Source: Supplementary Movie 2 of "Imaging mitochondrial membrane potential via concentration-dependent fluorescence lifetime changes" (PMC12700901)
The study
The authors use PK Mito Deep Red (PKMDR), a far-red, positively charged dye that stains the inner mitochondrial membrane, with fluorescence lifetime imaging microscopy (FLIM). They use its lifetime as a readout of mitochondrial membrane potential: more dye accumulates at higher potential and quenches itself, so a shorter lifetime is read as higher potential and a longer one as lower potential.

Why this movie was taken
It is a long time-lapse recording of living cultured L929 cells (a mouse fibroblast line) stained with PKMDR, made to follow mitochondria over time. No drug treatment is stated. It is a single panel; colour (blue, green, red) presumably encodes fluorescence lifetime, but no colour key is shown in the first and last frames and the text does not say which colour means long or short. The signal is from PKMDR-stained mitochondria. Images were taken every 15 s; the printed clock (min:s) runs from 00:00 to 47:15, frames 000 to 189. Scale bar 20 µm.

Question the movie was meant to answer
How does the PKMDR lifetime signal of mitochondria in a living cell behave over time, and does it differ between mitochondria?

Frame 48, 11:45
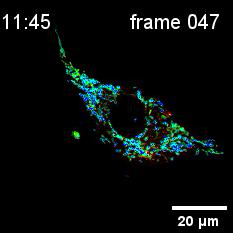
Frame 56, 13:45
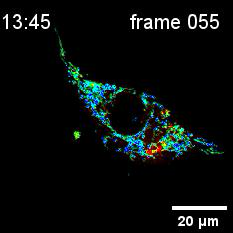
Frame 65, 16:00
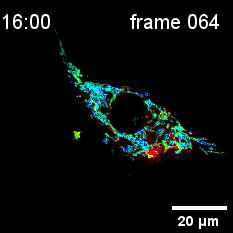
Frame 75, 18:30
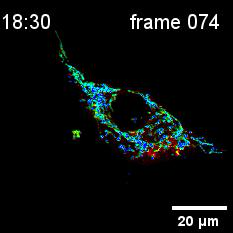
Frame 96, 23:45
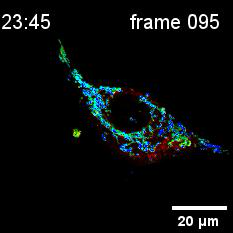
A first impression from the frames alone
Recurring long-lifetime flares grow and shift along one side of the cell before a group-scale event. Seen: the lower mass flares at 10:45, again at 13:45, at 16:00 along the cell edge and at 17:30 inside the mass toward the lower process. The largest flare is at 20:15-20:45, at the base of that process. Most of the upper-process network keeps its lifetimes. The site shifts and the flares mostly enlarge, with partial recovery between them. Known: depolarisation can spread between neighbouring mitochondria through ROS or calcium, and quenched dye brightens when released. Inference: this may be slow, local propagation of depolarisation among mitochondria under stress, possibly from light, rather than independent single events. Dye-bearing membrane moving along the edge remains possible.

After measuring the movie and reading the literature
Repeated mitochondrial power-loss bursts in one cell corner
In one mouse fibroblast, mitochondria in a single corner of the cell repeatedly and abruptly gave a signal read as lost membrane potential; the bursts piled up over about ten minutes and then slowly faded, a pattern the authors already plot in their Figure 6.

Mitochondria hold an electrical potential that concentrates this dye; when it falls, dye leaves and the lifetime lengthens, shown red. Movie 1 behaves that way: succinate turns purified mitochondria blue and FCCP abruptly reverses it.

Limits first. This is one cell, and there is no second potential probe, membrane marker, ROS or calcium sensor, or change of light dose. The test for ordered spread came out against it.

The flares are real. In the lower mass red is almost absent until frame 43, then jumps in four main bursts (frames 44-45, 56-57, 63-66, 77-79), with local flares at 71 and 82. Peaks go 13, 20, 33, 24, 45 and the troughs rise (5, 10, 20), so bursts start before the last has cleared; the upper-left network hardly changes. Run backwards, the film gives less burst area at every threshold, though not fewer events at the lower ones. Whole-field shift and repeated frames do not explain this.

Newly red pixels fall on structures that were blue or green moments before in 9 of 9 burst frames (43-75%, against 20-27% by chance), and few were previously dark. Afterwards red lingers as a haze between and beyond mitochondria, and blue-green signal recovers only late. The best reading is grouped depolarisation followed by dye release, resembling the paper's FCCP-treated cell. The fall in potential is inferred, and recovery of the same mitochondria is not shown.

Propagation is not supported. The right-hand limit of red advances in about four blocks, but bursts also fill in to the left, and event order in space is null at 5 of 5 thresholds. Total red grows; individual bursts do not. A recurrent vulnerable patch is the simpler reading. Light stress is possible but untested. A neuron in Movie 3 shows no such events, where the detector found 20 of 20 synthetic flares.

The authors already show most of this. Figure 6b plots this region rising in sharp steps from about 1.0 to 1.4 ns with partial recoveries, and Figure 6a marks the large flare. Their text describes sudden decreases followed by recoveries, likened to mito-flashes, without spatial order or haze. Grouped reversible flickering is known in myotubes, cluster flashes are known, and dye-redistribution waves are known in neurons.

So the observation is confirmed but already plotted; the added inference of spread is unproven.

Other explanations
The first is a more specific version of the best explanation, so likelihoods do not sum to 1.

1. Directional propagation via ROS or calcium, about 12% (lowered). For: stepwise right-hand advance. Against: no spatial order at 5 of 5 thresholds, left backfill at frames 78 and 88, about four independent steps, one cell.

2. Recurrent events at one vulnerable patch without directional spread, about 60%, within the best explanation. For: no event order. Whole-movie close space-time pairs exceed chance (27 against 18, p=0.012), but within the lower window they do not (19 against 21.8, p=0.94). Against: troughs build up, so bursts may not be independent.

3. Mitochondria moving or leaving focus and uncovering long-lifetime dye, about 12% as the main cause. For: mitochondria rearrange, blue/green stays low, late standing red lies between them. Against: red appears within one 15 s frame on mitochondria; no whole-field shift.

4. Dye-bearing membrane or cytosolic pool moving along the edge, about 8% as sole cause. For: haze; TMRM oscillations that did not need functional mitochondria. Against: 9 of 9 burst frames land on mitochondrial pixels above chance and only 4-15% of new red was previously dark.

5. Actin wave through mitochondrial subsets, under 5%. Published cycling within 14 min; in HeLa about 4% of spontaneous depolarisations were actin-positive. No actin marker here.

6. Photon-count or display artefact, under 5%: jumps are large, local, and match the authors' lifetime trace.

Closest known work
Nearest: PMC12700901 (source, opened): same cell, same staircase plotted. Left as new after it: only the pixel-level detail (new red starts on mitochondria, then haze; no directional order).

PMC4244163 (opened): light-induced reversible flickering in TMRM-stained myotubes in parts of the cell ('flickering domains', median about 6.3 µm2, several mitochondria or a connected network). Same: local, grouped, recurring, reversible. Differs: 2 s sampling, myotubes, smaller domains, another dye.

PMC3981180 (opened): flashes with potential falls in single mitochondria or large connected clusters. Differs: pH probe; no minutes-long staircase in the passages read.

PMC3587568 (opened): slow TMRM oscillations and waves in neurons, with lifetime imaging, attributed to dye moving between quenched and unquenched compartments; oscillations persisted under FCCP. Differs: neurons, micromolar dye, before apoptosis.

PMC3228761 (opened): single-mitochondrion transients, about 71 s, neighbours stable.

PMC3150422 (opened; model); PMC2813265, PMC7519669 (search openings only): ROS-induced ROS release.

PMC11076292 (opened), PMC5056443 (search opening only): actin waves.

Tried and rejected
Directional spread: kymograph looked strong (rho up to 0.94 on the right), but the rotation null and event shuffles at 5 thresholds do not support it. Event-by-event enlargement: no area trend. More events forward than backward: not at thresholds 30-45; only area differs consistently. Purely moving dye pool: new red is on mitochondrial pixels. Whole-field shift, repeated frames: rejected. First plots were scaled by the blank last frame, then excluded.

